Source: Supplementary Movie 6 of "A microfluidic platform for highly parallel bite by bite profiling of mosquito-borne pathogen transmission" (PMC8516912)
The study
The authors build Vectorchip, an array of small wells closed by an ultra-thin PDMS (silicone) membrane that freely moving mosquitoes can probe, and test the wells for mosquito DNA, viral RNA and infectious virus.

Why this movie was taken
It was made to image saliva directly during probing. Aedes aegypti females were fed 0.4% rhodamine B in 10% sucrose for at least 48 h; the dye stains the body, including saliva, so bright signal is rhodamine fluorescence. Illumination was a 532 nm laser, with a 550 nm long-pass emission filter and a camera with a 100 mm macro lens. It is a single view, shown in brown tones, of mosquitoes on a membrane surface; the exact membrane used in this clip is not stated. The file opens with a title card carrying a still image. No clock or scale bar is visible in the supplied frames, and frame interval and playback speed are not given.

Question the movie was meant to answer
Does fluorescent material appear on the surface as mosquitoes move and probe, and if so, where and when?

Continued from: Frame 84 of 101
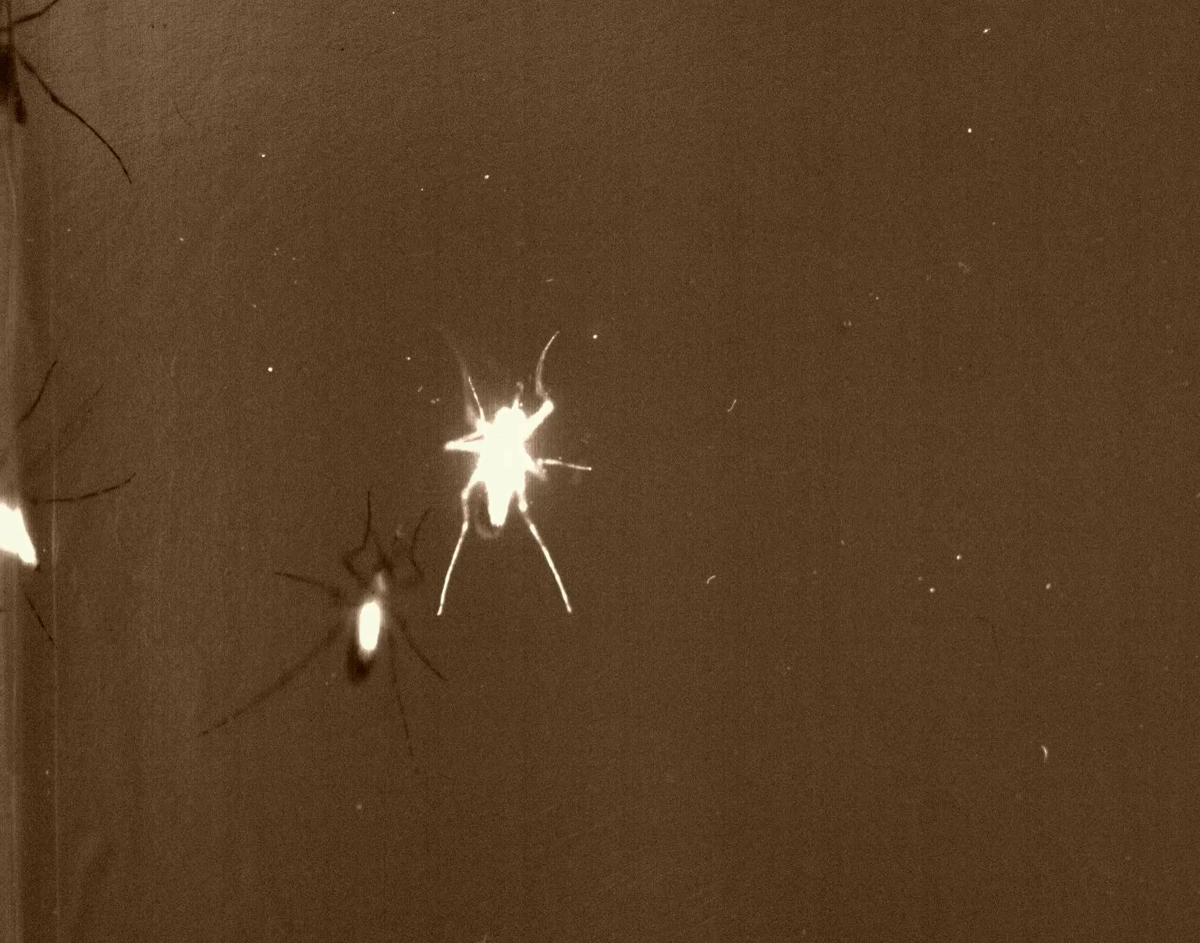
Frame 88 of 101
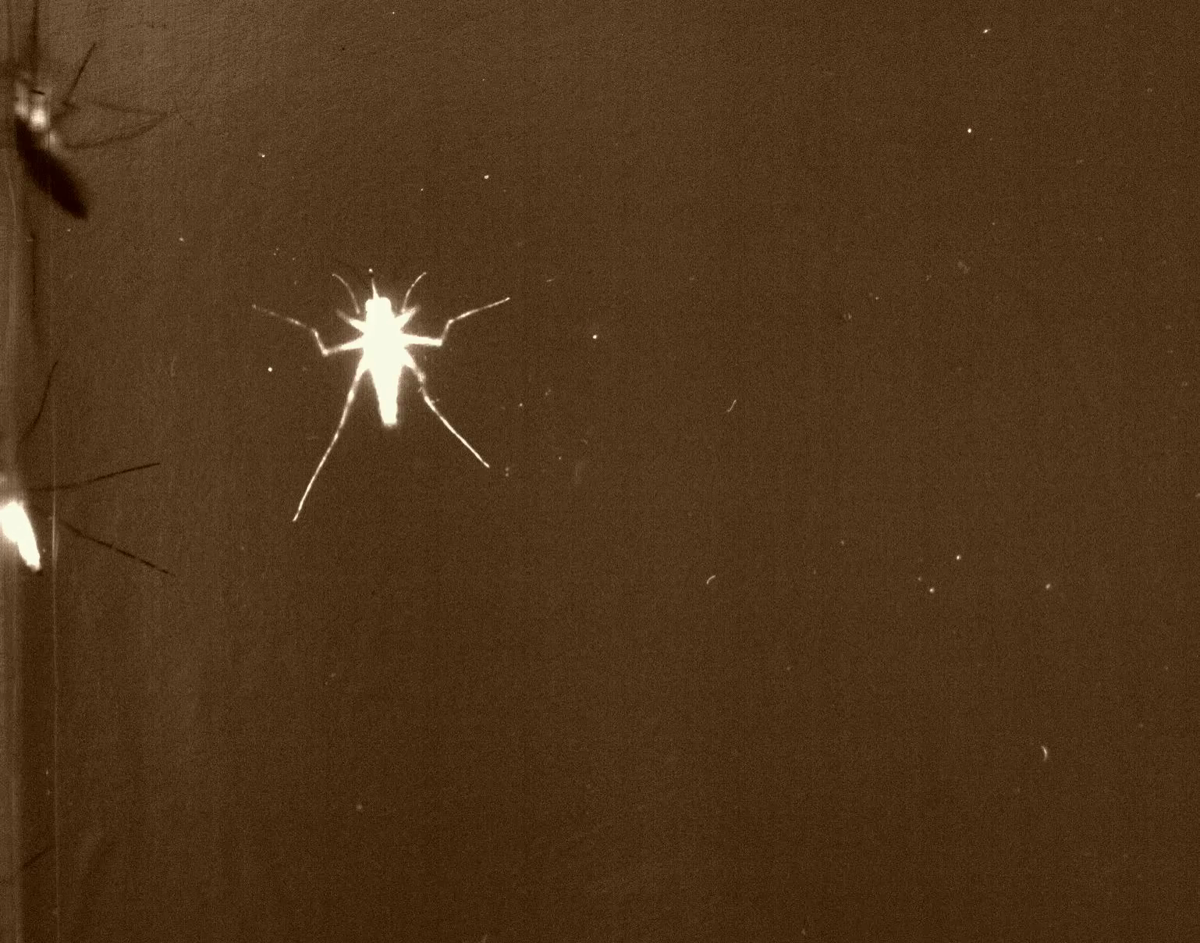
The strongly stained female gives up her site and walks on, probably disturbed by a close neighbour. The mosquito with the small abdominal patch gives way to a large blurred glow, probably its takeoff, just as her hind leg stretches into that blur. This could be a kick or contact, though depth is uncertain. The neighbour is then gone, and she steps sideways and forward about a body length.

Her move exposes a row of small dots on ground that was blank before she landed. Each lies where her proboscis tip had paused: the close pair from her first two touches, one from each later touch, and the brightest, about half as strong as the circled droplet, from her latest long rest. They record probable saliva from a series of probes, though dye wiped from the labella could contribute. No new dot marks where her feet or abdomen stood. Her proboscis now stands out as a thin rod whose bright tip travels with her.

A mosquito at the margin shows a partly bright thorax but a dark abdomen, the reverse of earlier visitors. Dye distribution clearly varies, so brightness of spots cannot measure saliva volume between individuals.

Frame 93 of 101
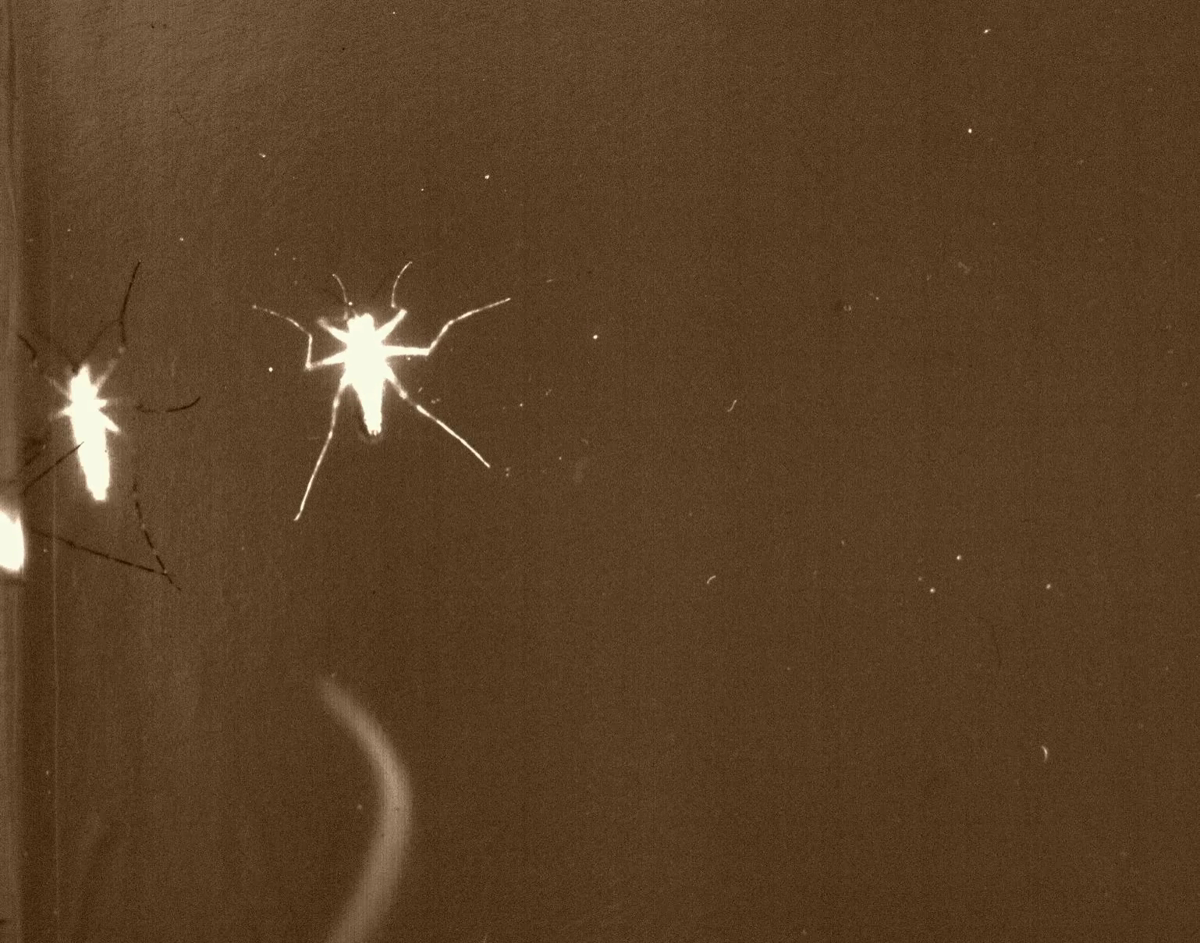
The strongly stained female has probably begun a fresh probe, or at least rested her mouthparts on a new spot. Early in the interval she pulls her head and body back and twists slightly while her middle and hind feet stay planted. Her bright proboscis tip leaves its earlier position, where no clear dot remains, so that brief touch or hover released no detectable saliva. A bright point then holds one place just ahead of her head while she stands almost still. The membrane there was blank before she came, so it is not an older speck; it is a lowered labium tip, a deposit or both, and only her leaving would tell.

A faint rim also appears around her abdomen's tip and persists as she stands. It was there at her earlier stances too, and no new dot marked the ground behind her, so a lowered abdomen is likelier than a drop of excreta.

The dark-abdomened mosquito leaves. A newcomer at the margin combines a bright body with dark legs, so body dye need not show equally in the legs. The curved streak is probably another mosquito in flight. The circled droplet persists unchanged.

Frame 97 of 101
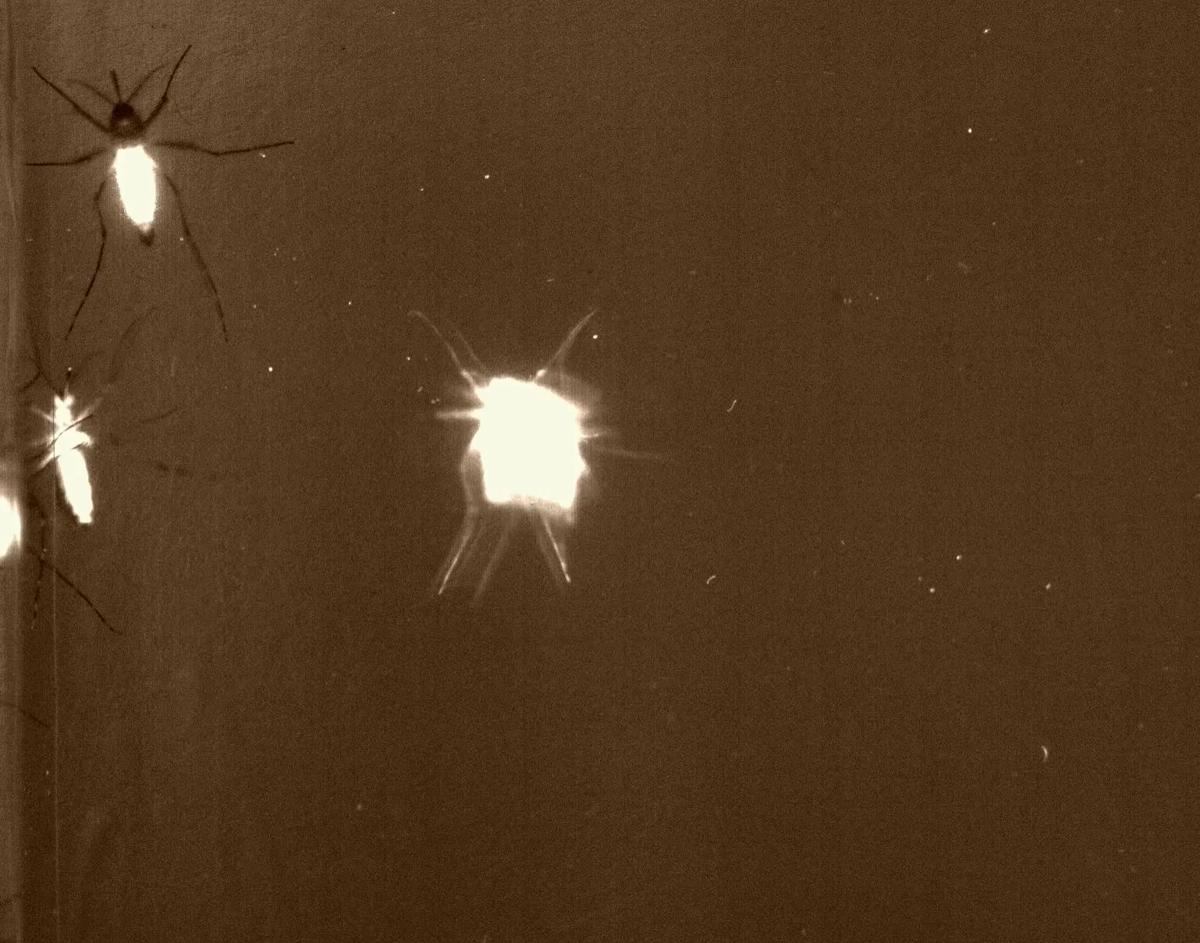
The strongly stained female has probably left saliva where she rested her mouthparts, again a longer rest leaving a clearer mark than a brief touch. She lifts her tip just ahead of the spot, twists while staying put, then sweeps a hind leg and walks forward. A dot stays behind at the same place, first beside her body and then alone, at roughly two thirds of the brightness it had with her tip over it. The membrane there was blank before she arrived, so it is not an older speck. The second dot she uncovers, hidden by her thorax and leg base, is old: it has been there since the footage began.

The rim at her abdomen's tip leaves no visible mark, which weakens the excreta idea. The broad glow with doubled legs is probably her hopping or taking off, though two overlapping mosquitoes are possible.

A newcomer at the margin has a brilliant abdomen but a dark head, thorax and proboscis, as expected if dye remains mainly in its sugar meal. Any saliva it releases could be poorly labelled.

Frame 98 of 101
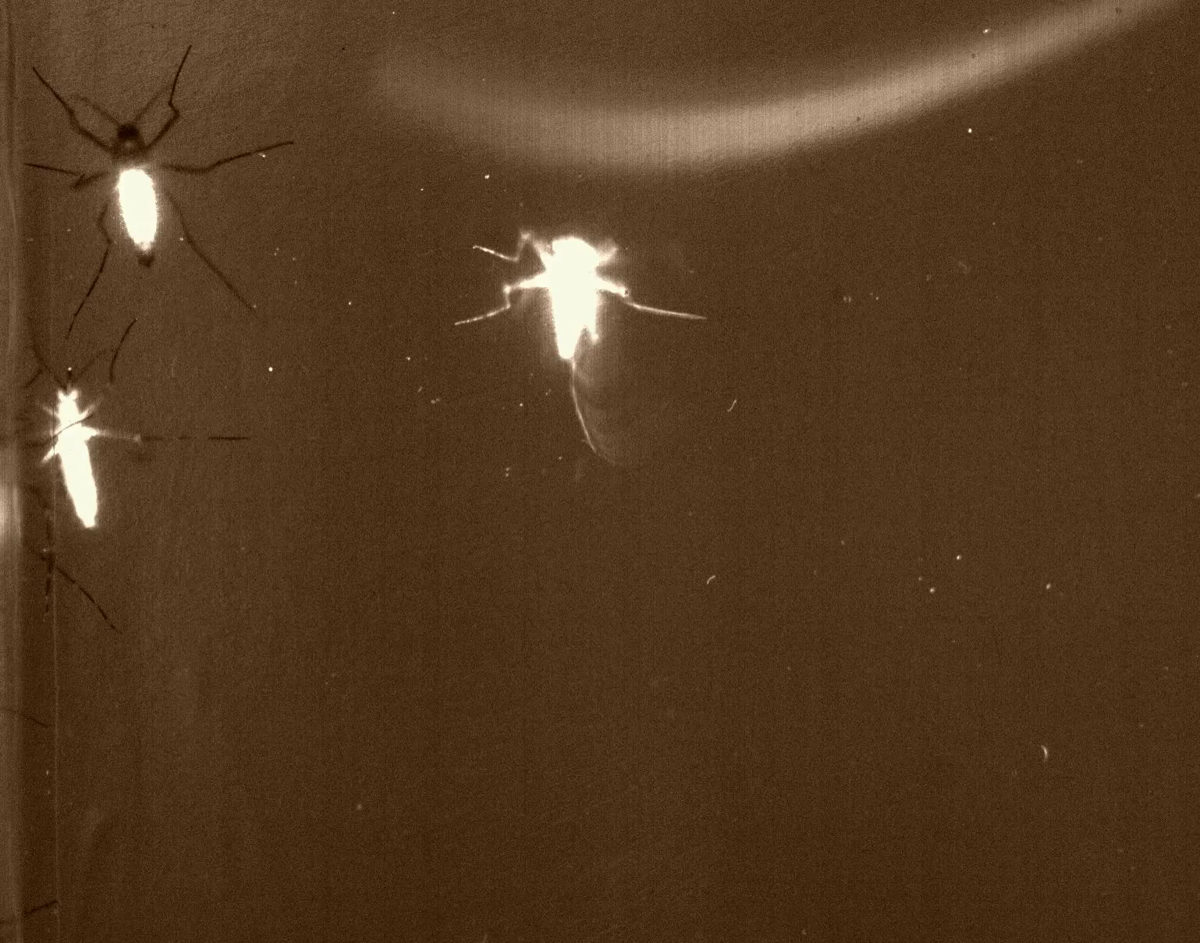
The strongly stained female has probably completed a short hop, or walked on quickly, and is now restless rather than settled to probe. The broad glow with doubled legs resolves into one female about a body length farther on, which favours my hopping reading. A second insect could still have flown off, and the broad arc ahead of her is probably a mosquito in flight. Her blurred hind leg is sweeping, perhaps stepping or in the raised-leg motion common in *Aedes*.

The ground the glow covered shows no new bright deposit. The small dots there, including the close pair, are those from her own earlier touches and have kept their places. She now stands against the circled droplet, which was there long before, so it cannot count as new saliva.

At the margin, the dark-thoraxed mosquito shifts backward over mostly planted feet and leaves no visible dot where its proboscis pointed. Poorly labelled saliva would look the same. The other exposed compact deposits neither spread nor fade.

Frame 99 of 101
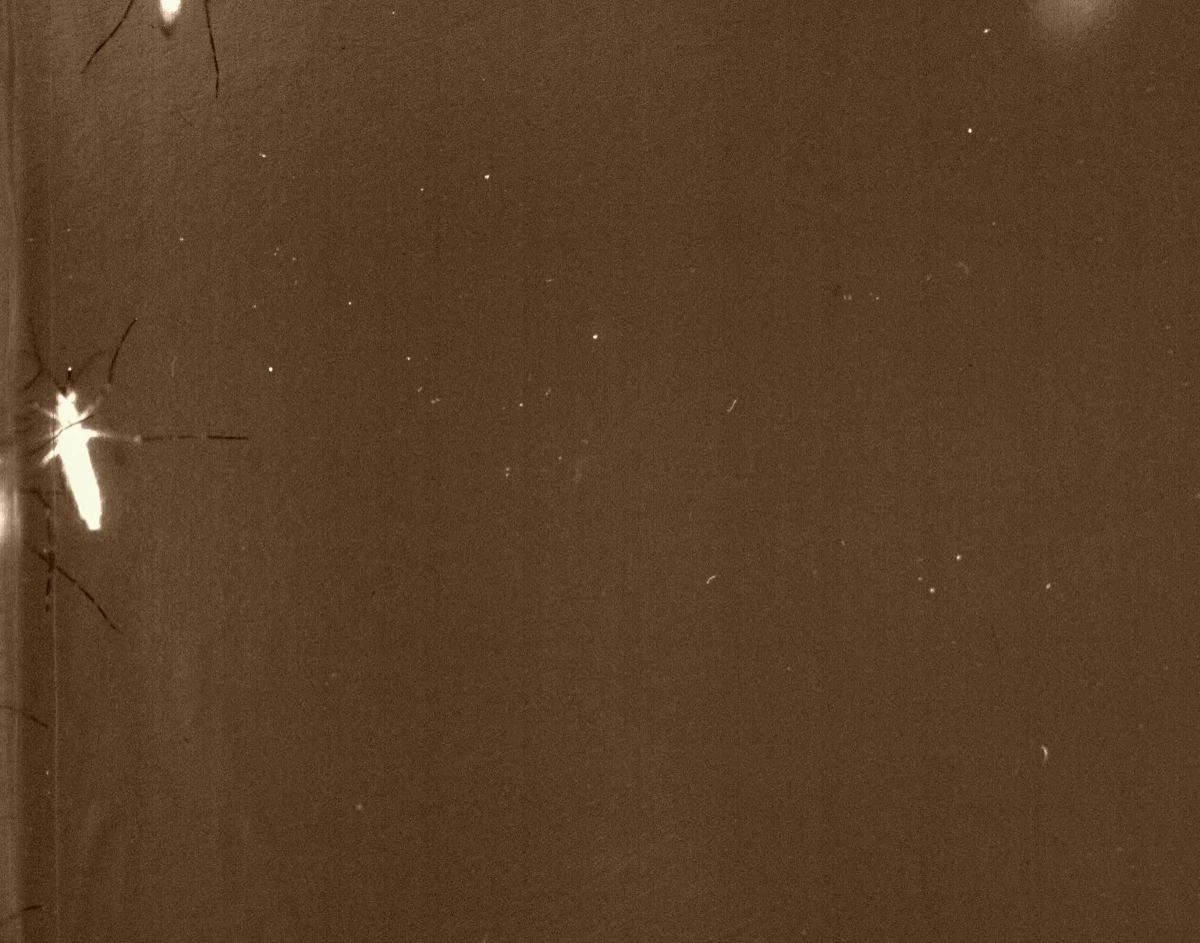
The strongly stained female leaves her last stop without depositing detectable saliva. The membrane where her head had been is blank, which fits a brief, restless landing rather than a completed probe. Her departure exposes the once-circled droplet beside where her abdomen stood. It keeps its place and brightness, so it shows only that the material stayed put while she stood against it. The soft glow at the far edge of the view could be her in flight, or the insect that made the earlier arc.

At the margin, the dark-thoraxed mosquito has probably walked forward until only its bright abdomen's tip and hind legs remain in view. It leaves no obvious new dot, though poorly labelled saliva could go unseen. Its bright neighbour keeps her stance, with her proboscis tip on one spot. The point there has been brightening and shows more clearly ahead of her head; it could be her labella seen better or fluid gathering at the tip, and release there is untested. The other compact deposits persist unchanged.

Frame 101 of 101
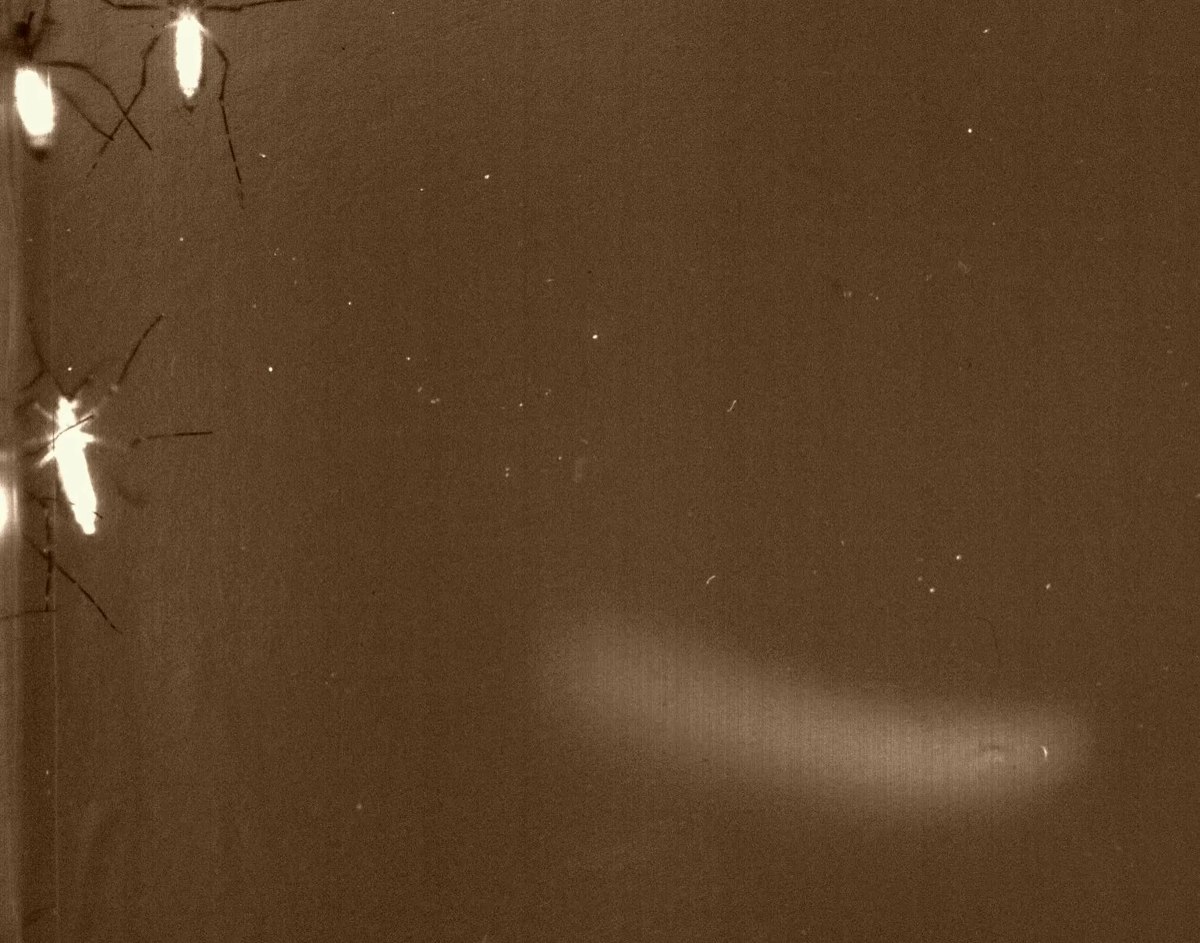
The membrane's interior has no settled mosquito now, so the closing frames test what the females left behind. The exposed compact dots persist without visible spreading. The broad arc is probably a stained mosquito flying during one exposure: it appears all at once and is far too large for saliva.

At the margin, the bright female has probably left a deposit. She shifts her head sideways and then slightly back, her dark proboscis no longer lines up with the point ahead of her, and the point holds its place with most of its brightness. The membrane there was blank before she arrived, so it is not an older speck; an unseen mouthpart tip still resting on it cannot be excluded. Nearby, one bright-abdomened mosquito backs into view and another with a dark head and thorax appears beside it, so the abdomen I assigned to the dark-thoraxed mosquito last time may belong to either. Neither visibly marks the membrane.

Overall, this movie supports compact saliva deposits at most sites where a proboscis tip rested, while a few brief touches and ordinary walking left none visible. Dye alone proves neither the dots' chemistry nor virus transfer.

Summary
Female *Aedes aegypti* pump saliva from thoracic glands through the hypopharynx, a stylet that the labium sheathes, and from other work they salivate while searching for blood; cutting the salivary duct sharply reduces blood feeding (PMC8960802). Rhodamine stained these females so broadly that glands and secretion could not be seen directly. Only what stayed on or in the membrane after a tip lifted could be tested.

Two females had probably left deposits by frame 38. A third held her tip on blank membrane from frame 33 while her head came down to it (38–43) and a thin streak reached past the tip, probably her stylets. She backed away and exposed a compact dot (50–51), circled by the authors. A neighbour left three dots at three successive touches (43–51), and a female near the margin left one (62–68).

A later, strongly stained female touched repeatedly (56–93) and left small dots at most tip sites. Walking left no obvious trail, and exposed deposits stayed compact through frame 101.

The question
Yes. Fluorescent dots appear where proboscis tips rest, and become visible when the tip lifts. For the third female, her neighbour and the strongly stained female, the membrane was blank before landing, so older specks are excluded. The clearest case is the circled droplet: blank at frame 31, under her tip from 33, exposed at 50–51 and present at 101. For the first two females (frame 38) earlier specks cannot be excluded. Position at the tip favours saliva over excreta or smearing from feet.

The moment of release is never visible. Dye wiped from stained labella could contribute, especially to faint marks, and the dots' chemistry is unproven. One pair of specks creeps about a body length across the field during the movie, so not every bright point is a deposit. Without a clock, timing can be given only in frames.

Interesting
1. The third female may show piercing. The streak beyond her fixed tip appeared at frame 37 and reached nearly a tenth of her body length by 41–42 as her head approached. The authors' bottom-up movie of a bite shows the stylets as a similar thin line. Her droplet was the brightest of the dots whose blank starting surface was seen. Confidence is moderate; a tilted labium is the alternative. Paired side and bottom views would test it.

2. Brief touches generally left fainter marks than longer rests. The neighbour's one-frame touch (47) left under half the brightness of her longer ones, and a one-frame touch or hover at 88 left nothing clear. The long rest at 56–62 left only a faint dot, so contact time is not the whole story. Assaying each dot for a salivary protein would separate secretion from dye transfer.

3. Dye loads differ strikingly. Some mosquitoes have a bright abdomen but a dark thorax (45, 62); another shows the reverse (88). Yet one with only a small bright abdominal patch left a faint speck where its tip rested (79–83), so a dark thorax does not rule out dye at the mouthparts. Dissected glands and collected saliva could be measured for dye in each mosquito.

4. Neighbours may interrupt probing. The strongly stained female moved as others approached (68, 73, 88), which could spread saliva over more sites. Confidence is low. Comparing touch duration and deposits in solitary and crowded females would test it.

